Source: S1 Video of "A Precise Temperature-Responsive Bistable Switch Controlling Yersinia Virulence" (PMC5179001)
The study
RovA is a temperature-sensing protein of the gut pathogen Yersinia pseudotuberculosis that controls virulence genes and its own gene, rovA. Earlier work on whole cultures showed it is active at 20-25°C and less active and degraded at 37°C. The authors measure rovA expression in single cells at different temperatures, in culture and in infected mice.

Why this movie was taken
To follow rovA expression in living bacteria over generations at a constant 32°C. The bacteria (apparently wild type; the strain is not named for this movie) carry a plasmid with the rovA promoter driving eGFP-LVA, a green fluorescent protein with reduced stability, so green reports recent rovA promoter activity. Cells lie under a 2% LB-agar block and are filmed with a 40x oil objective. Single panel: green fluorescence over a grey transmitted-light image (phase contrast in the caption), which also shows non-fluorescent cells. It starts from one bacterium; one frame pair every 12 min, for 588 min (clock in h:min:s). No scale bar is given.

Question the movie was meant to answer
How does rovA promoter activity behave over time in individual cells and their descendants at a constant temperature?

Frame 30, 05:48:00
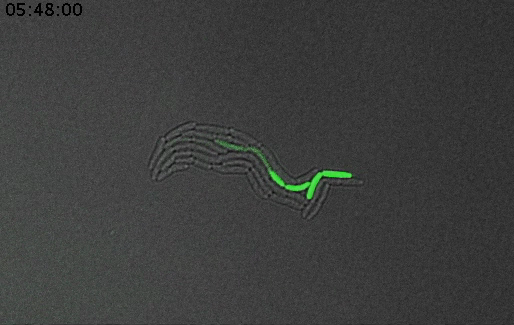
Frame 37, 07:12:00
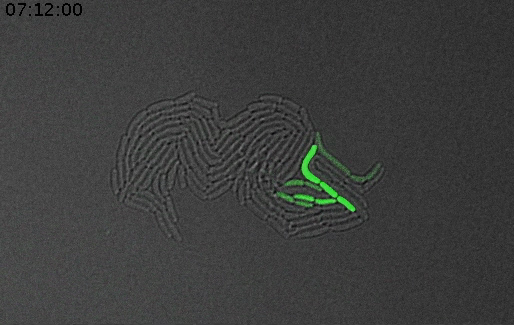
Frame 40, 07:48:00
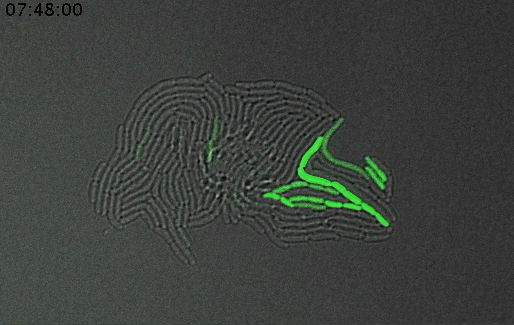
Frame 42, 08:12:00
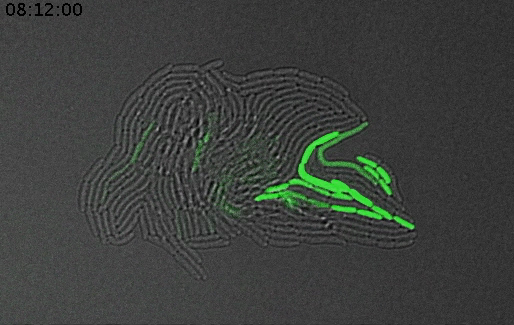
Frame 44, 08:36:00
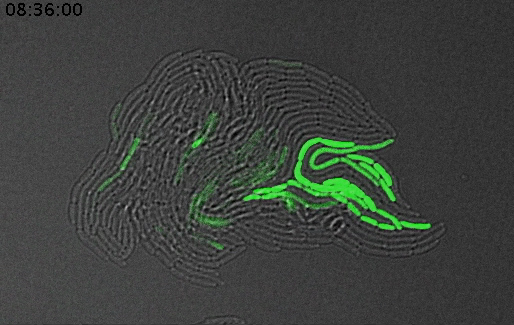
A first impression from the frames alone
Reactivation may follow lineage memory: the first cells to relight lie where the most recently faded high cells were. Frames: the inner pair of the high chain fades between 05:12 and 06:00-06:24 along the colony's long axis. When signal returns at 07:24, it appears as short files, not scattered single cells, in that same axial part of the colony. Dark files below and outside the bright group, which by position probably descend from the lineage that switched off near 02:24, stay dark to 09:48 beside the brightest cells. Inference: off cells may keep residual RovA or a primed promoter for a few generations, so the chance of relighting would depend on time since shutdown and not only on a late colony-wide cue. That would make the low state graded, with memory below reporter detection. The notes treat reactivation as scattered and do not test ancestry. I matched positions by eye across a buckling colony and did not trace the lineage.

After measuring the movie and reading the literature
Relit bacteria do not clearly remember recent activity
Tracing rows of bacteria back through one film shows that the first three rows to switch a virulence-gene reporter back on came from three branches that had gone dark at three different times, including, faintly, the branch that went dark first, so recent activity does not clearly predict who switches on again.

The claim needed the relit cells to be traced. Done here, it comes out mostly against: of three files that rise at 07:24 (two clear, one faint), one descends from the most recently faded chain. This is one colony.

The relighting itself is real. Signal is at background at 07:12 and rises at 07:24 in the fold (14.8), far lobe (6.4) and, weakly, a lower-left tail (2.2, above all eight local controls, and sustained). The signals are cell-shaped and grow. They are short files, as the reader said.

Cells lie in ordered rows whose junctions can be followed between frames. The lobe file is the left end of the bright chain, faded by 06:00, as the reader thought. The fold file is the row just outside the chain remnant. It belongs to a branch that faded around 04:48-05:12. The remnant itself, visible to 06:24 and so the most recently active there, is still at background at 07:24-07:36 while its neighbour is bright. Being one row apart explains why matching by eye went wrong; I give 10-15% that this row is mistraced, which would make the score two of three.

The tail can be followed along the bottom row from frame 30 to 38. It comes from the branch that switched off first and reached background near 04:12. Another lower file becomes bright from 08:24, assigned by position only. Many lower rows do stay dark, so the reader's contrast is partly true.

What remains for memory is weak: both clear files come from later-fading branches, chance p about 0.18 by my estimate, and the early branch rises least. That cannot establish memory.

The simplest account is switching on regardless of time since shutdown, inherited along files, with a late rise in frequency. A dimmed right-hand file recovers between 07:24 and 07:48, consistent with a shared late change, but its cause is untested; measured growth slows mainly after onset. No RovA was measured. The other two movies contain no full ON-OFF-ON lineage, and a dark S3 colony buckles without lighting.

The source paper reports reversible switching and models a critical RovA number, but its figure of this colony ends at 420 min, before relighting. Inherited-protein memory is already measured for lac (PMC7738171) and inherited promoter states for mar (PMC10359894). A rovA memory would be a new case of a known kind; this movie does not show it.

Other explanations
1. Memory by residual RovA, odds of relighting falling with time since shutdown: about 10-15%. For: the two clear files are from later-fading branches; the source model makes cells with fewer than six active RovA molecules wait for a critical number. Against: R stays dark beside relit r2; r2 (faded earlier) is brighter than L at 07:24; the branch off longest rises in the same frame.
2. Position or mechanics (compression, layering, local nutrients): about 15%; may set the timing. For: the fold file is at the buckling site; later files often lie at the edge (top 08:36-08:48, left from 08:36). Against: direct neighbours at one place differ; a dark S3 colony buckles without lighting to 05:48.
3. Glare, focus or display artefact: under 3% for fold and lobe, about 10% for the faint tail at 07:24. Against: cell-shaped, above all 8 local shifts at frames 38-41, grows.
4. Plasmid loss or reporter fault: excluded only for files that relit; open for never-relit files.
5. Mistraced row at the fold (r2 is really R): about 10-15%. Against: the R-tip landmark is seen frames 31-39. If wrong, the score would be 2 of 3 from the chain.

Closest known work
Nearest opened: PMC7738171 (passages), E. coli lac. Same: positive-feedback gene, lineages traced, reinduction lag set by inherited residual protein. Differs: externally switched sugar, measured properly, and supports memory. 
PMC10359894 (passages), E. coli mar in linear microcolonies: sub-trees of uniform promoter activity over generations. Same file-like inheritance; differs in inducer and no relighting after shutdown.
PMC5179001 (source, passages and Fig 1 opened): same colony, reversible switching, hysteresis model; no ancestry of relit cells.
Abstract or opening only: PMC7909444 and PMC6173691 (Salmonella SPI-1 bistability), PMC13251382 (Pseudomonas cells primed by ExsA).
Left as new: only the ancestry of 3 relit rovA files in one colony, which goes mostly against the proposed memory.

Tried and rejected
Automatic flow backtracking: kept 0.83-1.00 of known green on green, but jumped rows at the fold, so manual tracing was used; earlier runs timed out or failed on file reading. Random-line null: its p95 and p99 are inflated by lines touching bright cells; by it the tail at 08:00 (5.5) was below p95 (5.8), so I replaced it with a local sideways null. Fold reading of 2.4 at 07:00 exceeds its local null (max 0.5) but was 0.1 at 07:12 and R read 2.6 too, so not counted as early onset. Lower-edge file at 08:12 not counted (local shift reads 4.4). My first draft called the tail noise at 07:24 and untraced; checks corrected both.

